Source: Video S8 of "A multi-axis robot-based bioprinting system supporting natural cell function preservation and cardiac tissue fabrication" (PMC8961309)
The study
The authors turn a six-axis robotic arm into a bioprinter that places cells on vessel-like scaffolds under an oil bath, then culture the printed cells in a perfused bioreactor, and test how the cells behave afterwards.

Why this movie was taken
It belongs to the print-and-differentiate experiment. Undifferentiated human embryonic stem cells (H9) were printed onto a Matrigel-coated tubular poly L-lactic acid scaffold in three print-and-culture cycles, cultured for 2 days, then taken through a WNT-pathway-based cardiovascular differentiation protocol inside the bioreactor. Angiogenic factors were added to the perfusion medium from day 8 of differentiation. The recording is from day 12. It opens with a title page, then shows a single view that looks like transmitted light, with no fluorescent marker stated. The dark lower region is labelled 'Scaffold'. Scale bar 1 mm. Frame interval and real duration are not stated, and no clock is visible in the frames supplied.

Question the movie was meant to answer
At this stage of differentiation, is there any movement in the material on the scaffold, and if so where, and with what pattern over time?

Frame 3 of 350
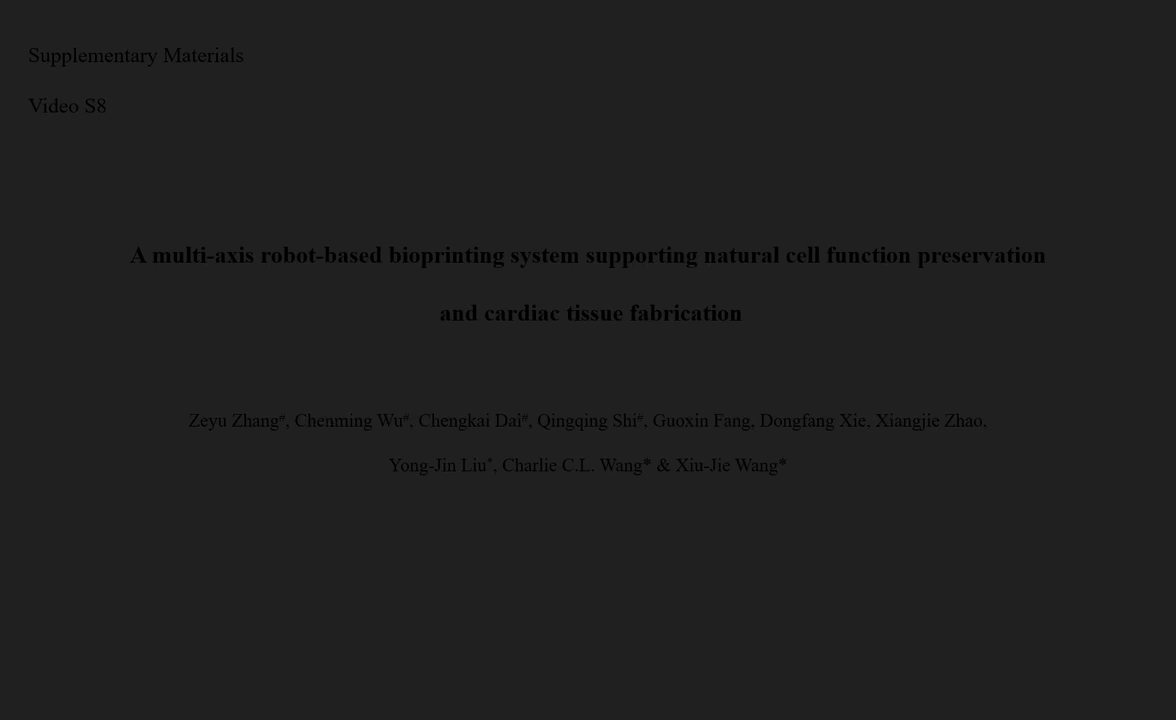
The system is a sheet of human embryonic stem cells (H9) printed in three rounds onto a Matrigel-coated poly L-lactic acid tube, where the matrix gives the cells integrin-binding sites and the polymer is a passive support. By day 12 the cells have been through a WNT-pathway protocol. In other pluripotent cultures, switching WNT on drives cells to mesoderm, and blocking it afterwards steers them to cardiac progenitors and then cardiomyocytes, which often start beating at about days 8 to 12. The angiogenic factors added from day 8 were probably meant to favour endothelial cells alongside them.

Immature cardiomyocytes typically fire spontaneously: membrane depolarisation and calcium release make sarcomeres shorten, and gap junctions spread the excitation to neighbours. The movie therefore tests whether the material on the scaffold moves by itself. Cardiac contraction should recur as a brief shortening and relaxation, return to the same shape, and be strongest in the cells rather than the scaffold. Medium flow or stage drift would instead carry things along or shift everything together.

No tissue is visible yet, only the title page, so the cells' state is unknown. The title's mention of cardiac tissue is the authors' claim, not evidence of beating.

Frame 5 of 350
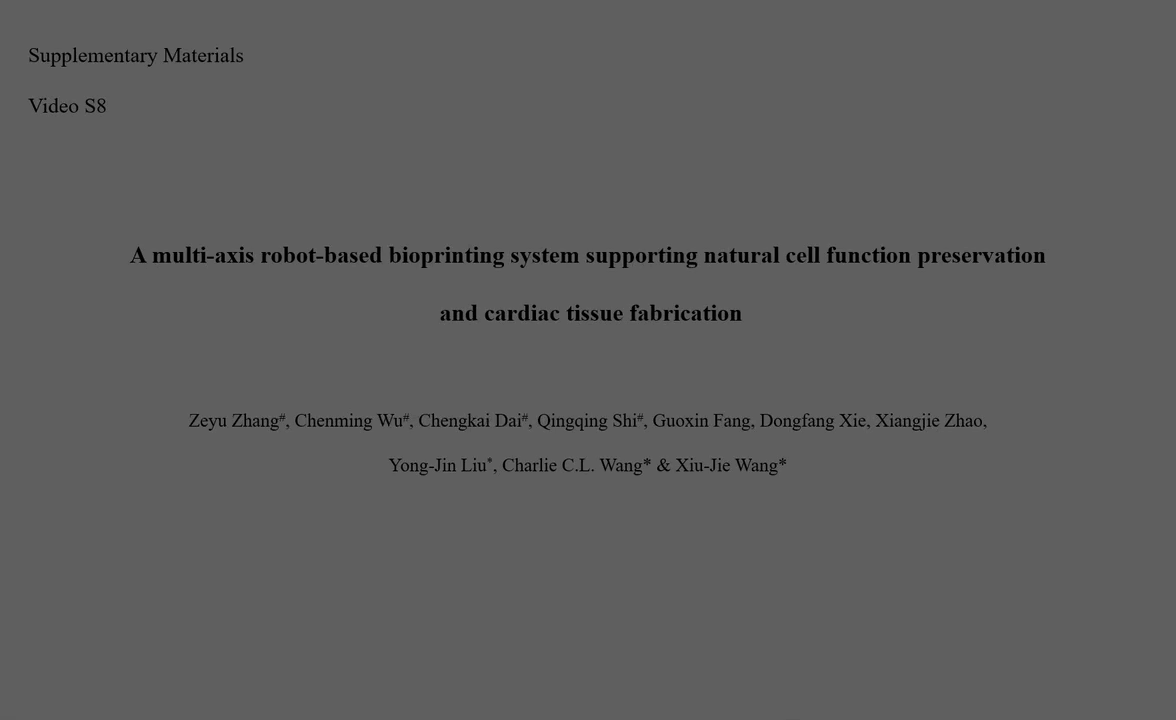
The printed cells are still out of view, so this interval says nothing about whether they contract: the title page is only fading in, and its brightening is an editing effect rather than any signal from tissue. The question of movement on the scaffold stays open, and no resting state of the tissue has been seen yet against which a shortening could be judged.

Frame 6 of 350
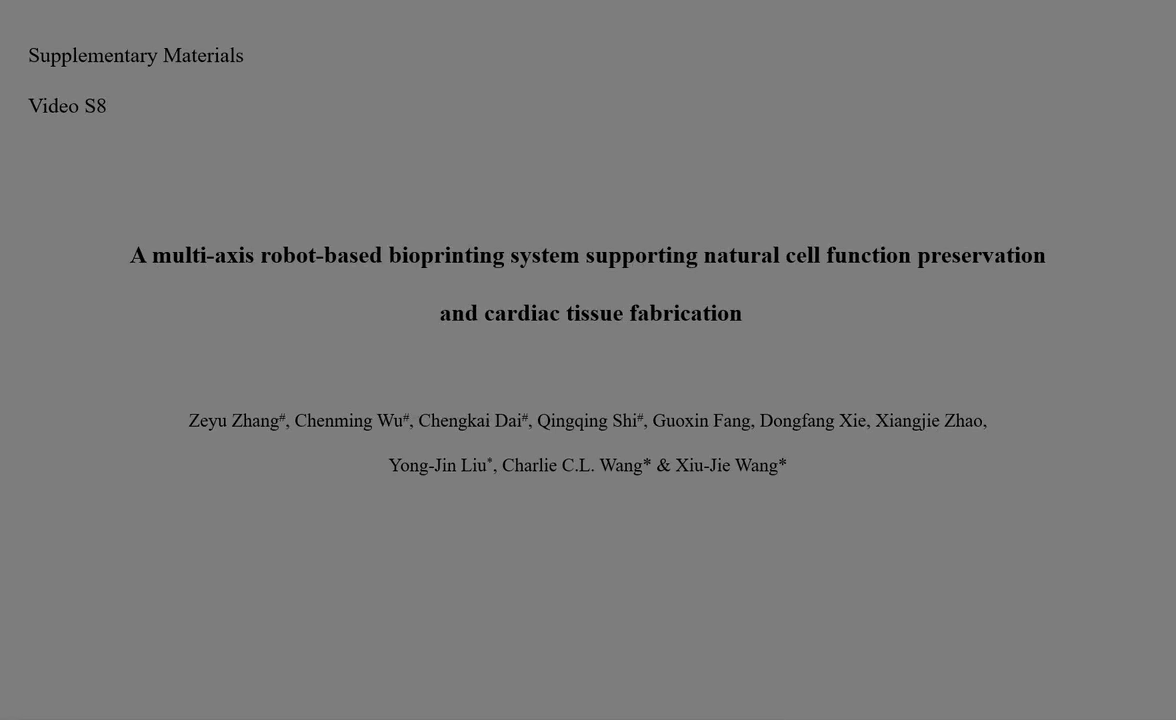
The cells on the scaffold remain unseen, because the title page is still fading in, so this interval adds no evidence for or against contraction. Whether the day-12 tissue holds excitable, shortening cardiomyocytes, and whether they act singly or as a coupled patch, can only be judged once the scaffold comes into view and its resting outline can be compared across several frames.

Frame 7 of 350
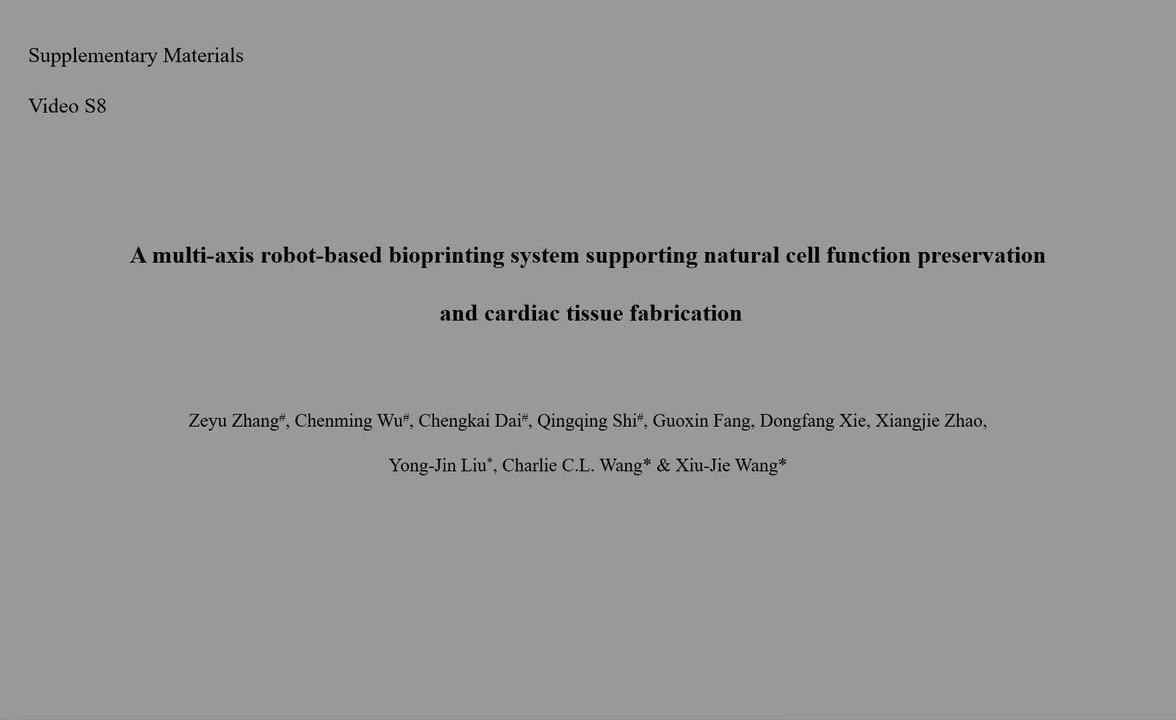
The printed tissue is still not in view, so its contractile state at day 12 stays unknown; only the title page continues to fade in, and that brightening carries no information about the cells. Nothing here supports or weakens the idea that the differentiated cells have become spontaneously active cardiomyocytes.

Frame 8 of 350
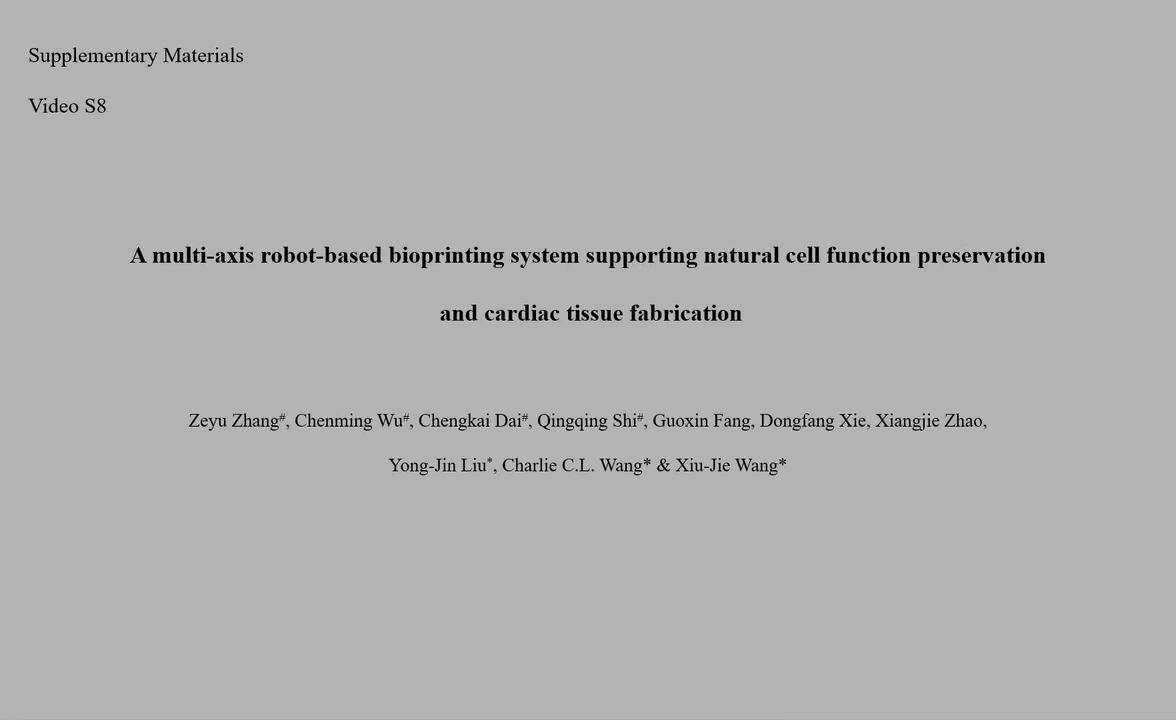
The day-12 tissue on the scaffold is still hidden behind the title page, which only brightens further as it fades in, so this interval shows no cell behaviour. Whether the differentiated H9 cells contract, stay still or move only passively with the perfused medium remains undecided, and no resting position of the tissue or scaffold is available yet for comparison.

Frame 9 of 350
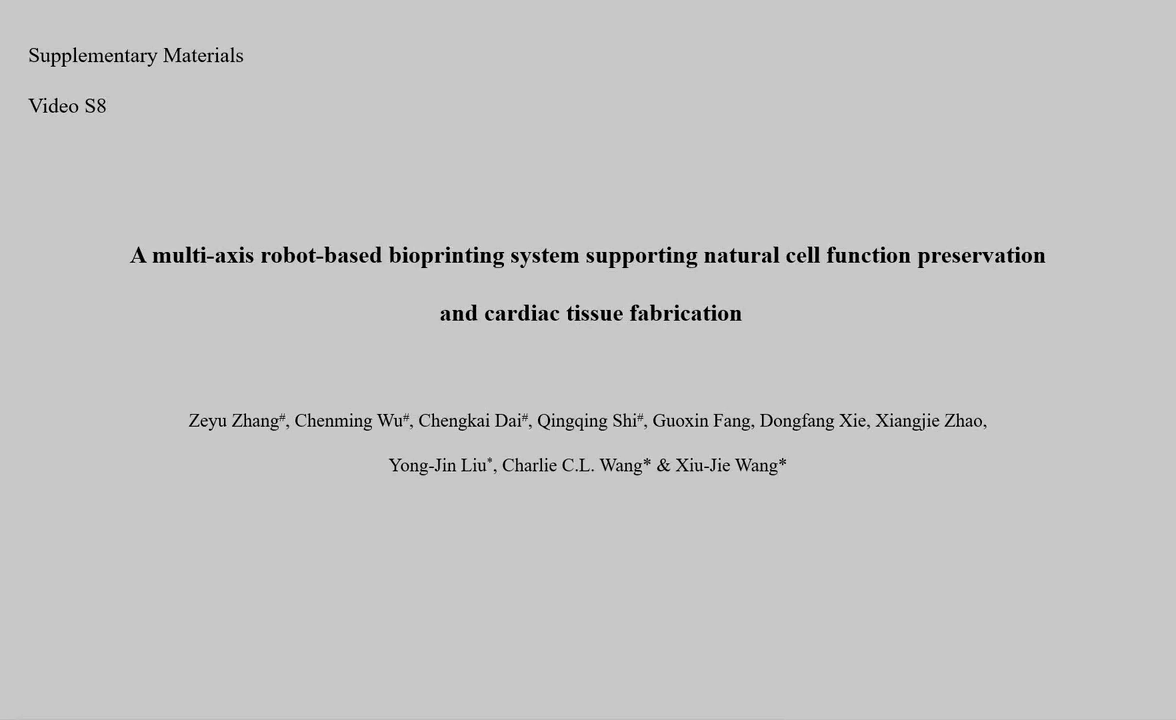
The printed cells have still not come into view, so this interval tells us nothing about whether the day-12 tissue contracts; the title page simply grows brighter as its fade-in continues, which is an editing effect. The differentiated H9 population could at this point hold beating cardiomyocytes, quiescent cells or a mixture, and the evidence so far cannot separate these possibilities.

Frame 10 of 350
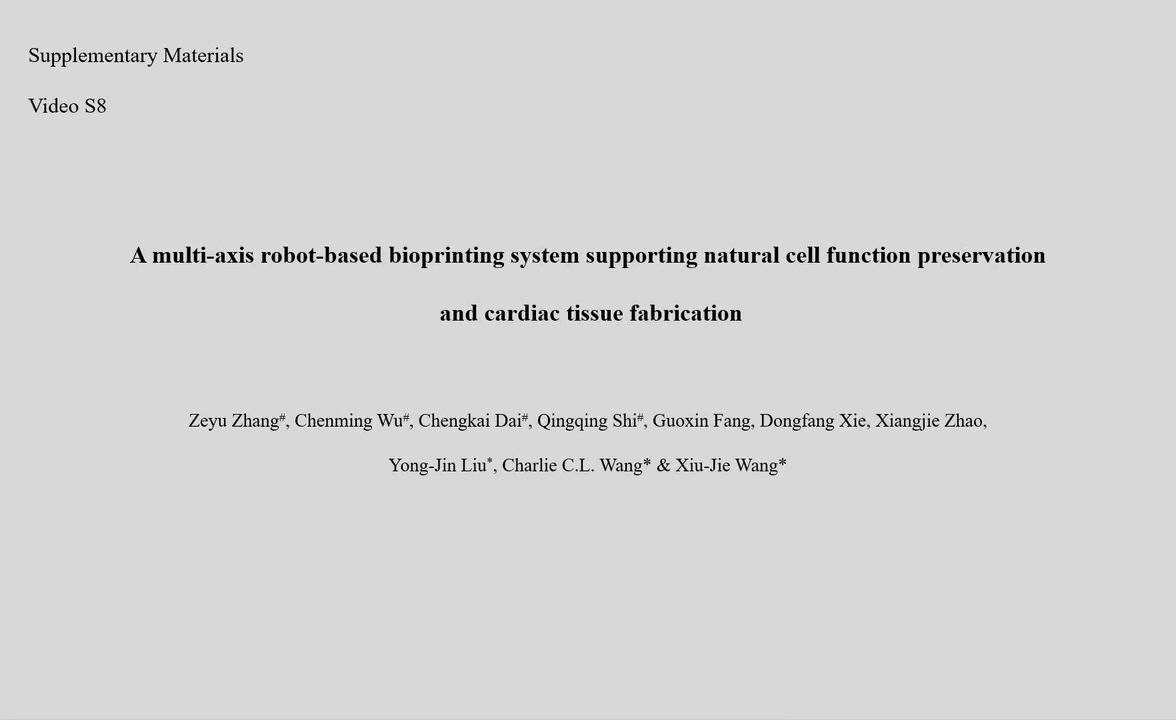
The differentiated cells on the scaffold are still out of sight, so their behaviour at day 12 remains unobserved; only the title page has brightened another step in its fade-in. The interval therefore neither supports nor weakens spontaneous contraction, and a resting shape for the tissue has yet to be seen.

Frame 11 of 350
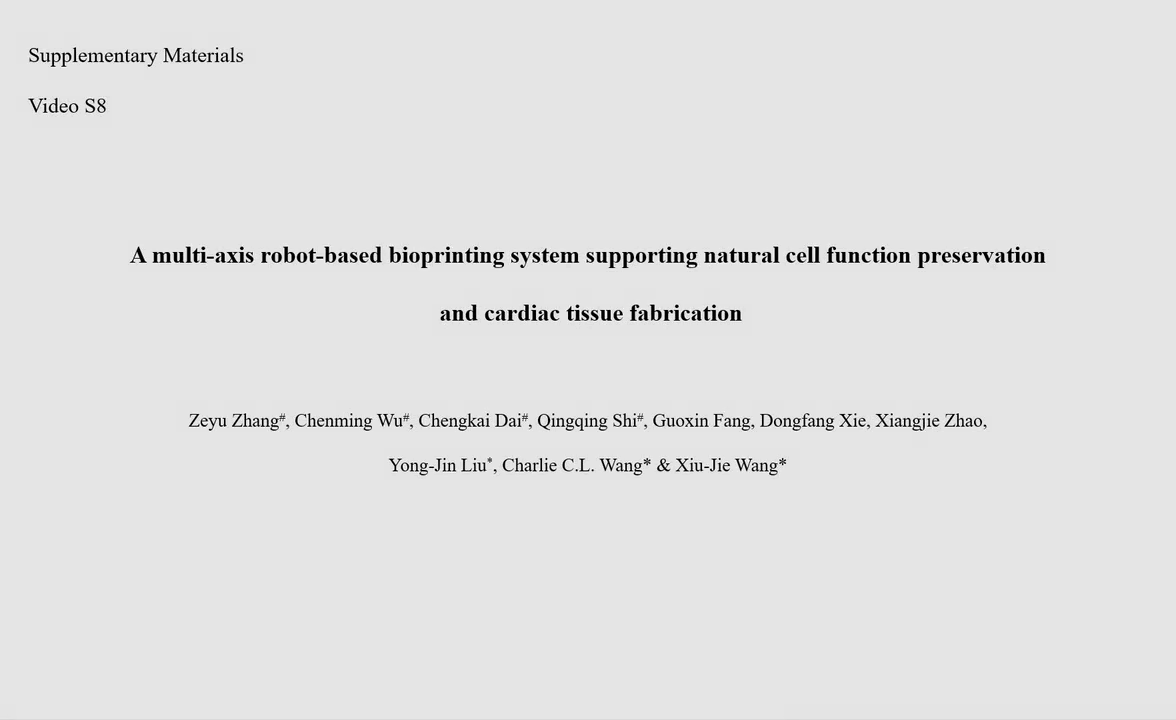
The day-12 tissue has not yet appeared, so nothing can be said about whether its cells are contracting, resting or moving passively; the title page has only brightened one more step as its fade-in nears completion, an editing effect with no link to the cells. The presence of spontaneously active cardiomyocytes on the scaffold remains untested by this movie, and judging it still requires a view of the tissue against the scaffold over several frames.

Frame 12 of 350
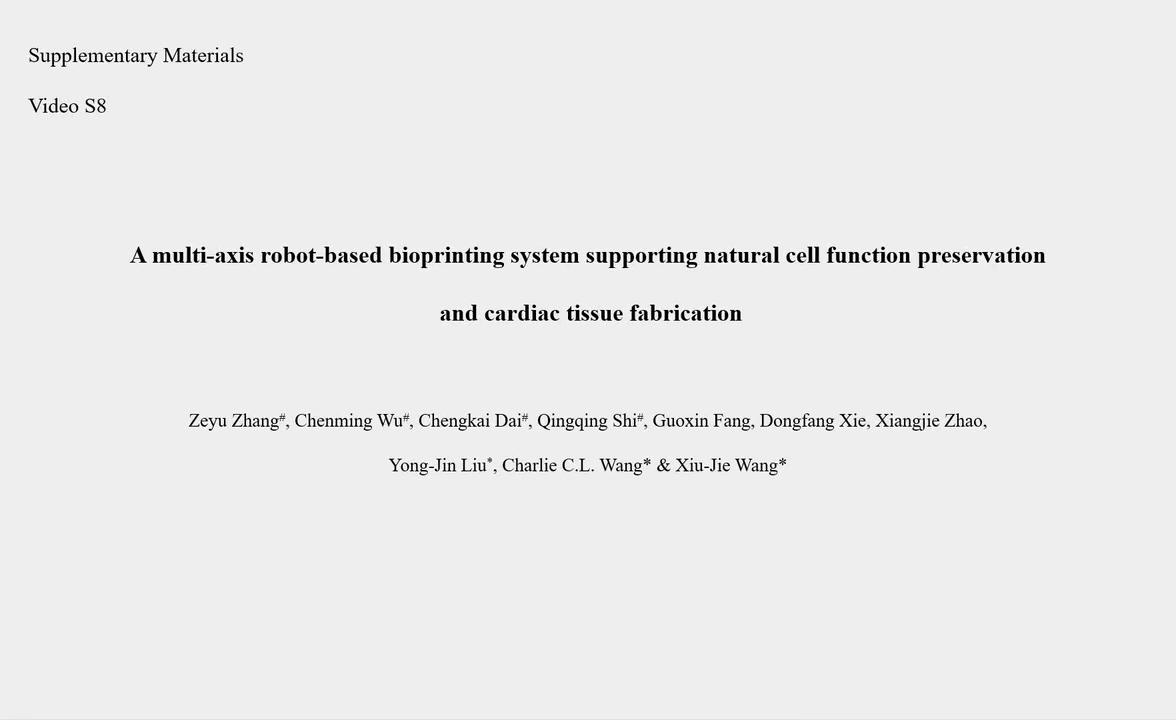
The printed cells are still not in view, so this interval adds nothing about whether the day-12 tissue contracts; only the title page has brightened slightly again, which is part of its fade-in. Cardiomyocyte identity, beating and coupling between cells all remain untested here until the tissue and scaffold appear together.

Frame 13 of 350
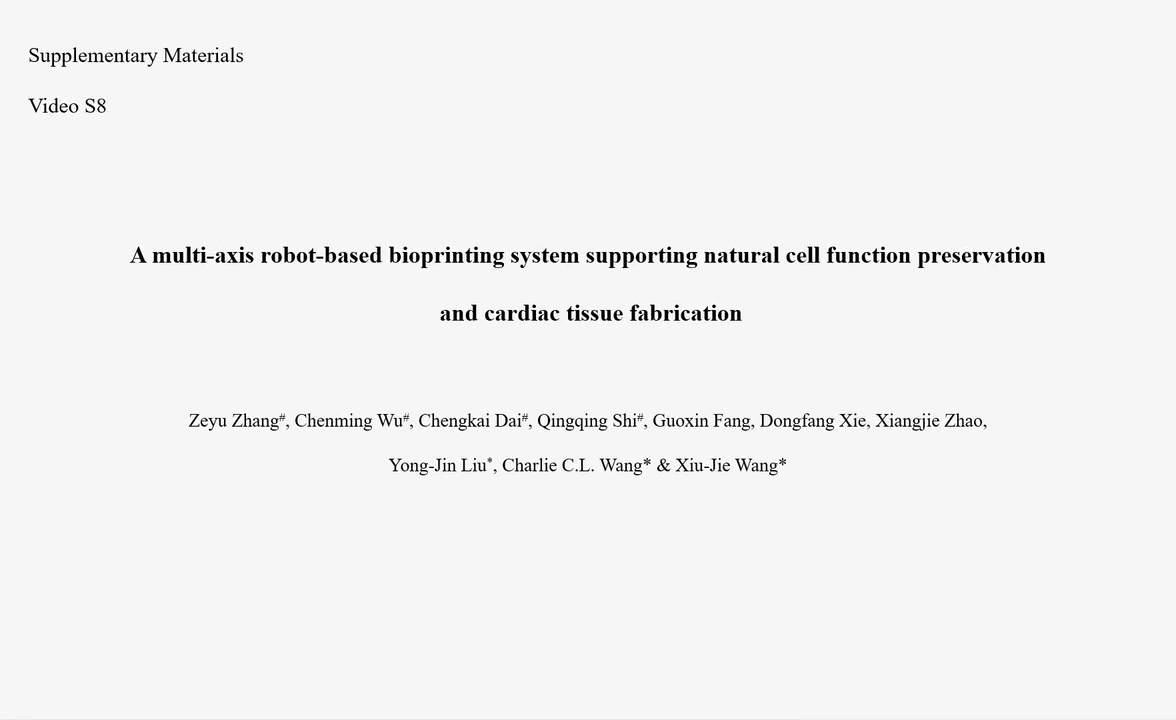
The day-12 tissue is still hidden behind the title page, which has only brightened one more small step towards the end of its fade-in, so no cell behaviour can be read from this interval. Whether the differentiated H9 cells on the scaffold beat, rest or are merely moved by the medium stays undecided until they come into view.

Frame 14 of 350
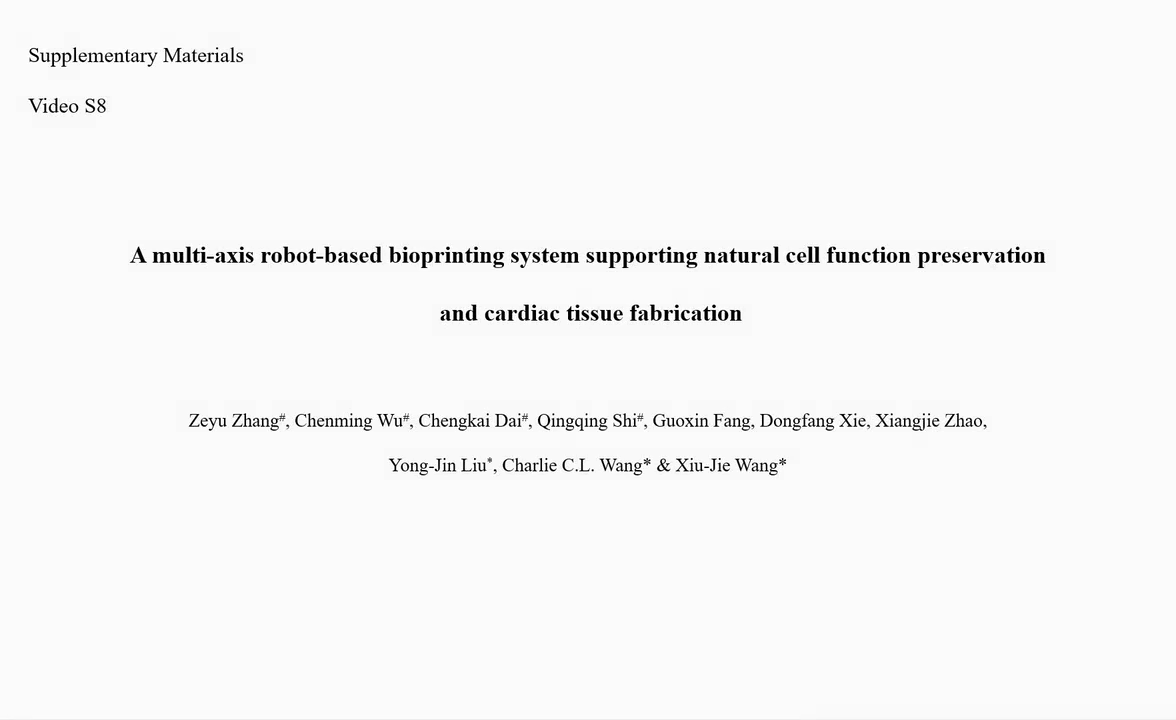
The printed cells remain out of view, so this interval gives no information about whether the day-12 tissue contracts; the title page has only reached nearly full brightness as its fade-in finishes, an editing effect. Whether the differentiated H9 cells beat, rest or move passively on the scaffold is still an open question.

